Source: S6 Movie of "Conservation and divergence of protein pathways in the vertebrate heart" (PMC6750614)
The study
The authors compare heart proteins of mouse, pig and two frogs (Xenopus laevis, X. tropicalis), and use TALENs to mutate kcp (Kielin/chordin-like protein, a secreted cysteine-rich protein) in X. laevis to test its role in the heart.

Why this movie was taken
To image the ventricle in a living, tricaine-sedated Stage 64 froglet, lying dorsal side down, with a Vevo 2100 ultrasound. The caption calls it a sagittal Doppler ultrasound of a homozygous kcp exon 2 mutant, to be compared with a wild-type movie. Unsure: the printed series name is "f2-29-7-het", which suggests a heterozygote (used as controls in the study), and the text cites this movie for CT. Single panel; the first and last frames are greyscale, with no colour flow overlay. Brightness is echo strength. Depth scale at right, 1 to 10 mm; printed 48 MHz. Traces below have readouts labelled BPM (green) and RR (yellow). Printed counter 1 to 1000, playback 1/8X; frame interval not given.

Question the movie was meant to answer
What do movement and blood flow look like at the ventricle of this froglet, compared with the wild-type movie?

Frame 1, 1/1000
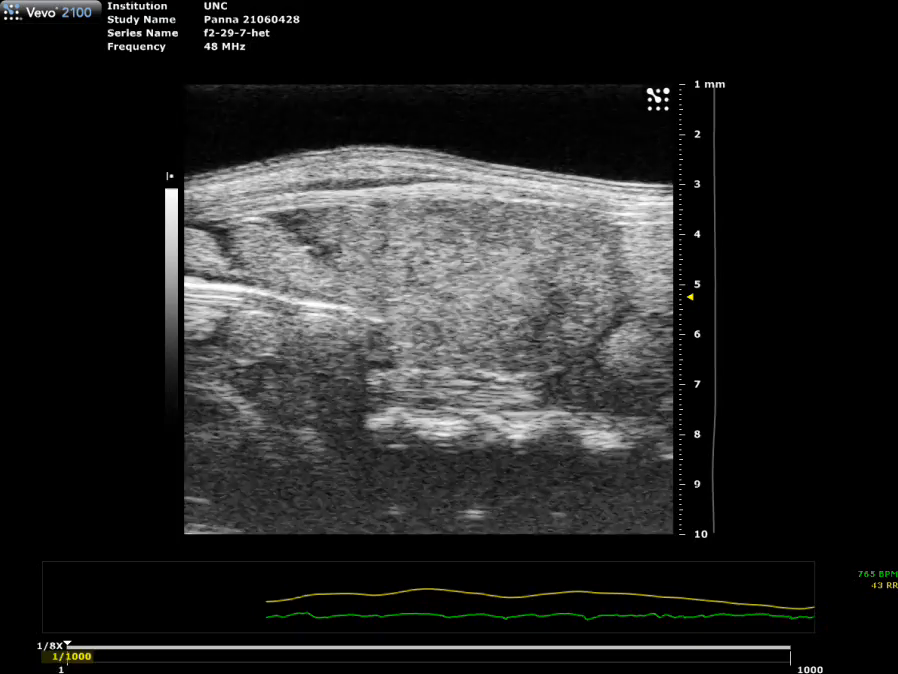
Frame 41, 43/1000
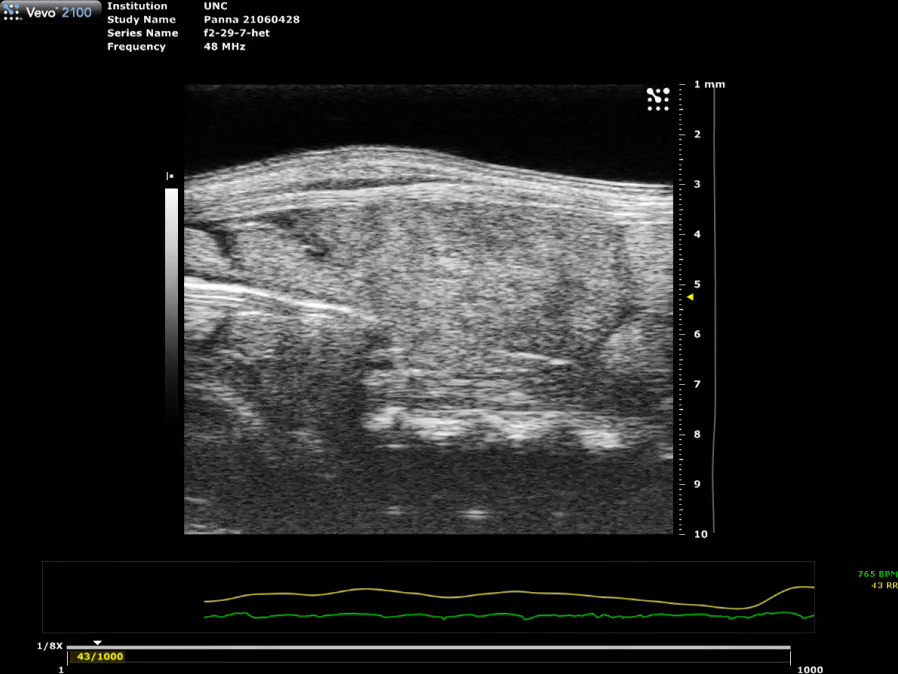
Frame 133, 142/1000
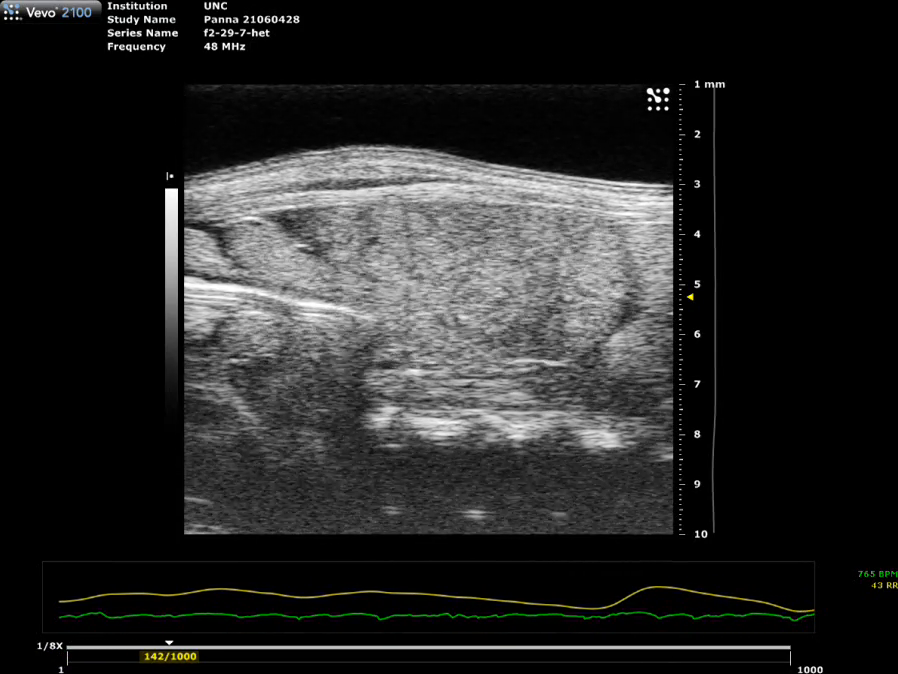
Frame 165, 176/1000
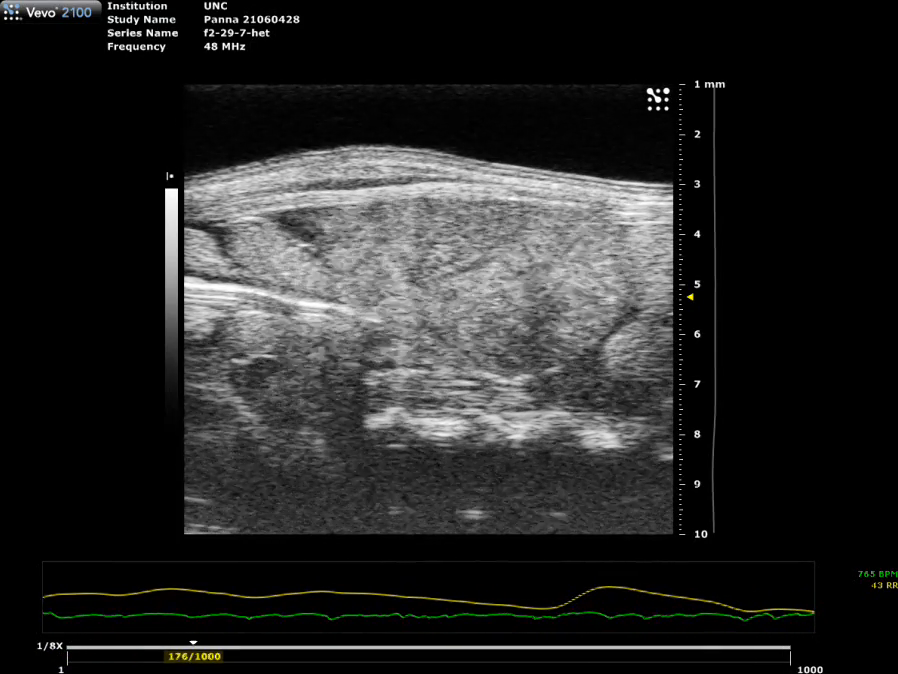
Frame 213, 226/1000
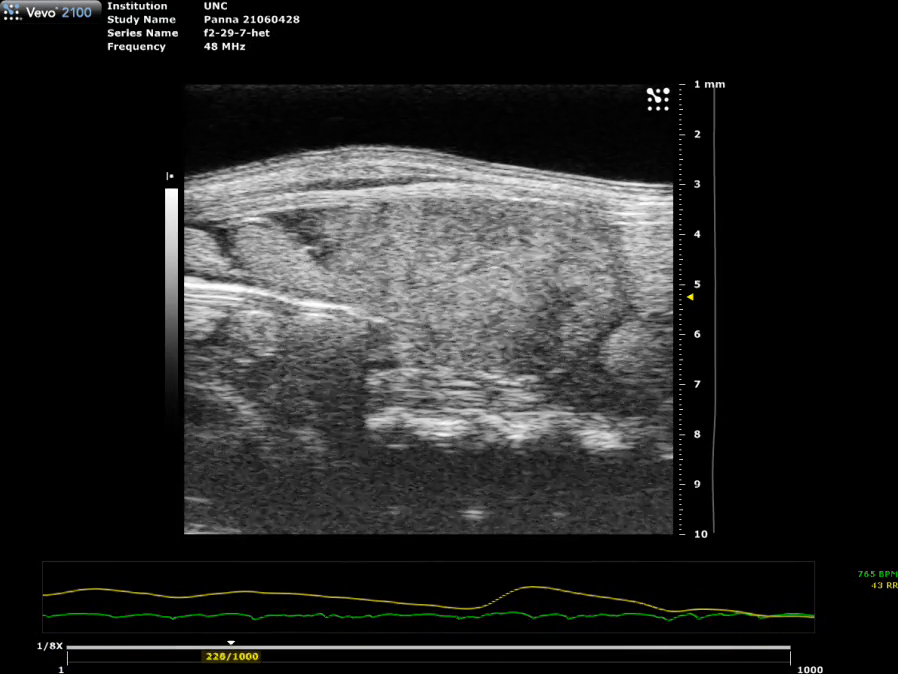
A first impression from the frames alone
Genotype labels conflict in both this movie and its comparison, so any apparent phenotype could be reversed. This movie is captioned as a homozygous mutant but its series name reads 'f2-29-7-het', and the notes record 'f2-29-8 null' on the movie captioned wild type. The printed study name, 'Panna 21060428', looks like a mistyped date, so hand-typed labels can contain errors here; but two opposite labels suggest swapped files or captions more than a random slip. The cycles differ (242 against 214 counts), as does the visibility of shrinkage, so correct assignment determines the direction of any proposed kcp effect.

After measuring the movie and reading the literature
Printed genotypes contradict captions in two frog movies
In 2 of 2 movies that print a genotype, the on-screen label contradicts the caption (the "normal" frog heart is stamped "null", the "mutant" one "het"), so this one pair cannot show what losing the kcp gene does until the genotyping records are checked; which label is right is untested.

Kcp is a secreted protein whose loss, the paper says, deforms the frog heart valves and reduces blood flow before froglets die. S5 and S6 are offered as a wild-type and a homozygous mutant heart.

First, what is missing. Only genotyping records or raw scanner files for animals 29-7 and 29-8 can say which label is right, and neither is available. The one biological comparison I could make came out against an exchange: the captioned mutant, S6, moves less than S5 (temporal SD 10.05 against 12.42), and its heart speckle changes less (0.15-0.23 against 0.56-0.61 over three regions; body wall near zero). That is the direction reported for mutants. It is weak evidence, from one animal each in different planes.

What is seen. S6, captioned homozygous mutant, is stamped "f2-29-7-het". S5, captioned wild-type, is stamped "f2-29-8 null". No text change appears in any of the 468 kept frames of either. Thus 2 of the 2 movies that print a genotype contradict their captions; the other four print none.

What it probably means (inference). Methods names F2 animals with a 29 bp deletion and sibling heterozygous controls, so the stamp most likely reads generation, allele, animal, genotype. Fig 6 uses "Null" and "heterozygous" in that sense. A single exchange of files or captions would explain both stamps and give the stated design of null against heterozygote. I put this at about 0.55. The main rival, about 0.3, is that the stamps were provisional: genotype was assessed after imaging, blind, and the motion data favour the captions.

How far it reaches. Only the S5/S6 pair. Neither movie contains colour flow (0 red pixels; 450-2710 in S1-S4 by the same test), so the caption's "alteration in blood flow" cannot be read from them directly in either order. The text cites them for CT, which they do not show. Fig 6D Control matches S2 and the null panel resembles S4 by eye, whose stamps carry no genotype; the histology is separate. Cycle lengths of 242 and 214 counts say nothing about kcp from one animal each. "Any apparent phenotype could be reversed" therefore holds for this pair, and not for the paper's kcp conclusion, so the interpretation is partly supported.

Verdict: a real record conflict that the paper does not mention. Sample mix-ups are well known (PMC4592999). This is a correction query, not new biology.

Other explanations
R1. Captions right; stamps were provisional or mistaken and later corrected by genotyping. About 0.3. For: genotype assessed after imaging; weaker motion in the captioned mutant; study name 21060428 looks like a typing slip for 20160428 (inference). Against: 2 of 2 stamps must be wrong in opposite senses; a genotype typed before imaging would sit badly with the stated blinding.
R2. Recordings filed under the neighbouring animal's series at the scanner, captions right. About 0.1. For: consecutive numbers 7 and 8. Against: needs an unmentioned later correction.
R3. "het"/"null" does not mean kcp genotype. About 0.05. Against: Fig 6 and legend use "kcp Null" and "heterozygous" so.
R4. Text artefact or splice: not supported; header unchanged in all kept frames.

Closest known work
PMC6750614 (source, opened): supplies the F2/29 bp key and the captions; does not report the conflict. PMC4592999 (Broman 2015; passages opened) is the nearest known case: 18% of genotypes mixed up in a mouse cross, including pairwise swaps and off-by-one errors. Same: animal and genotype record disagree. Different: found from expression data, and could be corrected. PMC5305221 (reGenotyper; search listing only): about 4% of samples mislabelled in eight datasets. New here: only that this particular movie pair carries opposite stamps. A search for a correction found none, and a Kcp/Xenopus heart search returned no other paper evidently using this line; a notice outside PMC is not excluded.

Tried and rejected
Header splice or text artefact: none seen. Hidden colour flow in S5/S6: none in the sector; a wider crop had given 34 and 7 red pixels, gone when restricted to the sector. Deciding genotype from motion: it favours the captions, but cannot decide with n=1 and unmatched planes. Heart rate from the BPM readout: unusable, jumping 181-814 in S6. Reading "29" as a calendar day: disfavoured by the 29 bp deletion in Methods. Calling S1 and S3 one animal: not claimed, image labels differ. Matching anatomy to S1-S4: not attempted, views and series date differ.

